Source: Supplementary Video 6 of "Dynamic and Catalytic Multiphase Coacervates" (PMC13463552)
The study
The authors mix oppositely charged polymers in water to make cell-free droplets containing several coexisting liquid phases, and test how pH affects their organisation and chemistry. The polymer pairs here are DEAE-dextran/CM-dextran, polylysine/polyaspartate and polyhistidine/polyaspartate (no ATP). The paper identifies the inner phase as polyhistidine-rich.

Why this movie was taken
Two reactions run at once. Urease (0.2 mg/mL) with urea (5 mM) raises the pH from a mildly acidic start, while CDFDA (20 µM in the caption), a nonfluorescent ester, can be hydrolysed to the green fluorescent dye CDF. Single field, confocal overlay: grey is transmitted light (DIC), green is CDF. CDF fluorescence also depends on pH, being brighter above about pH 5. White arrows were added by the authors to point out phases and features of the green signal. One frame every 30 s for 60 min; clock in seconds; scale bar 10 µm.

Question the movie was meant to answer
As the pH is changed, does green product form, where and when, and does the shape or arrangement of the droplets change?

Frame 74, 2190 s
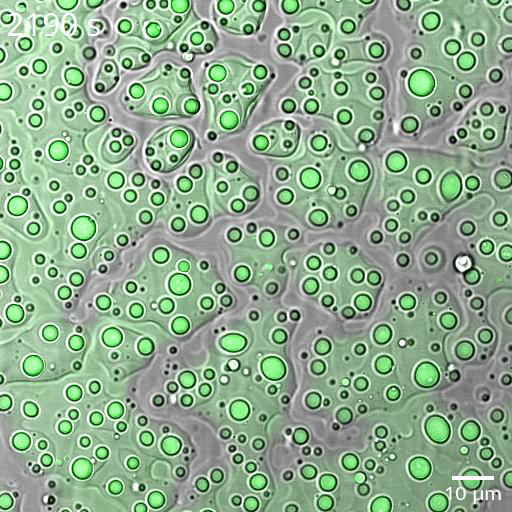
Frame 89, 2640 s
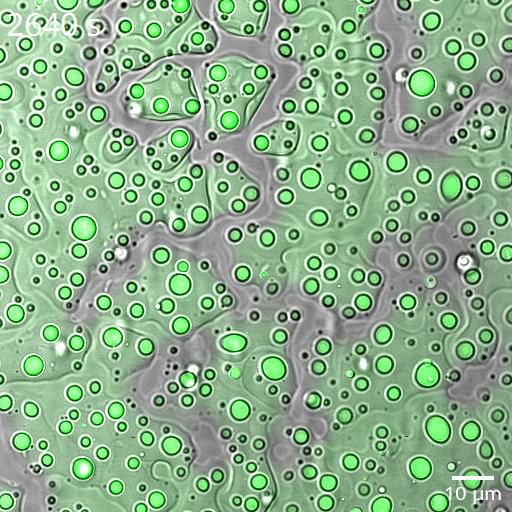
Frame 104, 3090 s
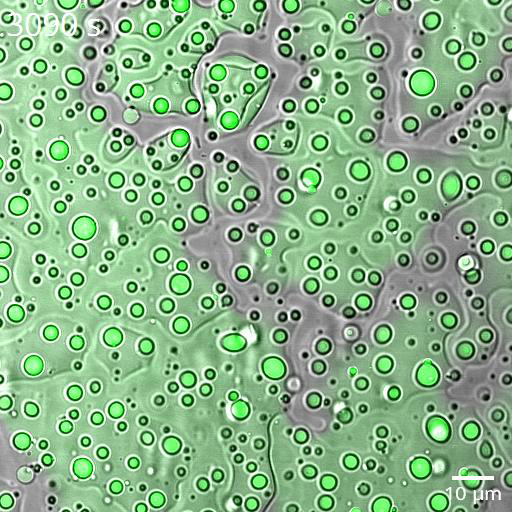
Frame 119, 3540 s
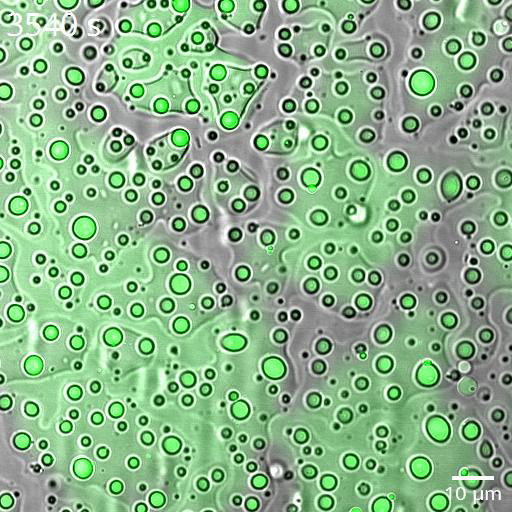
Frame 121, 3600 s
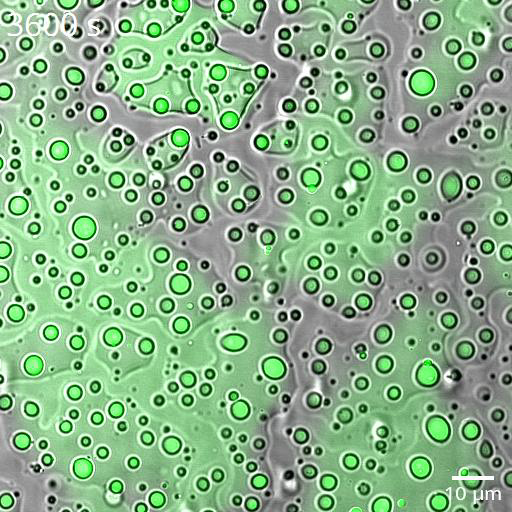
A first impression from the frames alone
CDF-positive liquid first withdraws from a core cluster, then covers it again. Seen: around frames 69-79 the pocket borders the cluster and the patch to its right carries CDF. By frames 93-100 the dim area has grown over the cluster toward the oval core. By frame 103 the whole area is CDF-positive again, and the cores have not moved. Note 7 treated this pocket as static before it flooded, so the loss before refilling is new. Inference: this may be a cycle of local dewetting and rewetting, or an upper layer moving through the optical section. It would mean coverage can reverse well before the withdrawal near 3540 s. A focus change is the main rival, but other patches do not all dim at the same time.

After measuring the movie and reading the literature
Liquid sheet retreats from beads, then refloods them
In a film of merging polymer droplets, the dyed outer liquid thinned around one group of fixed beads for about five minutes and then flowed back as neighbouring gaps closed; surface tension pulling liquid toward those closing gaps is a likely but untested cause.

What this movie cannot show is the cause: it has no z-stacks, no film heights and no phase labels. What it does show is one clear event. As urease raises the pH, the outer coacervate spreads into sheets that carry the green product and surround fixed polyhistidine-rich cores. Around one cluster the green liquid held at 30-37 units until frame 87, fell to 15-17 at frames 94-97 and reached 44-48 at 104-105. The right side of the same patch did not dip, and cores did not move. The loss began later than the first reader said, at frame 88, and was partial inside the cluster.

Focus needed a careful test, because the section height really changed at frames 84-92: small cores brightened by about 40% relative to the sheet and rims shifted everywhere. At nearly matched height, however, the cluster margin had changed by -0.43 of plateau and other margins by 0.01; the excursion itself changed the cluster by 0.00. So focus explains many small rim cycles but not this one. Two other places thinned as much, and a loose scan finds 21 small cycles. The site is not unique.

The order of events suggests surface tension. Gaps beside this patch closed at frames 86-92 as the cluster thinned, and the liquid returned as the left sheet advanced at 98 and the pockets vanished at 102-103. Video 3, with labelled CM-dextran, shows the same order at one corner: retreat as its patch joins a neighbour, return after two large sheets join. That is 1 of 4 other movies; the other three were viewed but not scanned.

I then tested the rule across the main movie. Of 27 losses, 11 followed a gap closure within 80 px, against 5-6 expected by chance (p=0.03 and 0.003). But 16 did not, the link fades at 150 px (p=0.11 and 0.05), the radii were uncorrected, and many losses fall during focus changes. At the threshold used, the patch was also already joined to its lower-right neighbour, so these were gap closures, not proven fusions. I give capillary drainage 50%. A film surface sinking through the section fits equally well, and no core need have been bared.

The paper reports coalescence of the outer phase; its figures skip these minutes and withdrawal was not found in passages read. The nearest paper opened, PMC12716314, has whole-droplet pH-driven dewetting. This is a modest new instance of ordinary liquid behaviour.

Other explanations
1. Focus or height change. Real at frames 84-92: small-core brightness over plateau went 2.16, 2.98 (frame 86), 2.15 (96), with field-wide gains (8230 px, frame 85) then losses (5182 px, frame 89). It explains many rim cycles and may sharpen the start at 88. Against it as sole cause here: the excursion changed the cluster margin by 0.00; other margins at matched height changed by 0.01; the dark state remains at frames 96-97 when the index is at baseline. Frames 93-95 were not perfectly matched (2.25-2.48). Probability 0.1. 2. Film surface sloping down through the section, with a thin layer continuing above or below: compatible with all data and with the best explanation; whether any core was bared is unknown. As a separate cause (flow or settling, not gap closure): 0.2. 3. True dewetting from a pH-driven interfacial-tension change: most margins and the right of the same patch do not thin; 0.1. 4. CDF chemistry or bleaching: the 3 small cores in the cluster stay as bright as the other 49 (100 vs 93 at frame 95) and Video 3 shows it with labelled polymer; <0.05. Drift or display scaling: excluded.

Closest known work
Source PMC13463552 (opened): same system; coalescence to a continuous outer phase is reported, temporary withdrawal was not found. Nearest other paper opened: PMC12716314 (passages), reversible pH switching of outer-phase wetting around inner coacervates with fatty acids; same theme, but droplet-wide, complete and driven by interfacial tension. PMC8954583 (opened, passages): receding dextran/PEG on evaporation; different driver. PMC12232295 and PMC5040479: abstracts only. What is left as new: a local, minutes-long loss and return of the outer sheet around fixed cores, counted at 1 named site and 1 site in Video 3. Redistribution of liquid by surface tension during coalescence is established knowledge.

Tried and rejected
Focus as sole cause (rejected for this site by the matched-height comparison, a check, although a real excursion exists). Uniqueness of the site (rejected). Calling the preceding events first fusions (withdrawn). A general rule that losses follow gap closures (not supported: 11 of 27 at 80 px). Total pocket area (mixes advancing and retreating rims). Losses after frame 110 coincide with falling small-core brightness, so the withdrawal near 3540 s was not used.

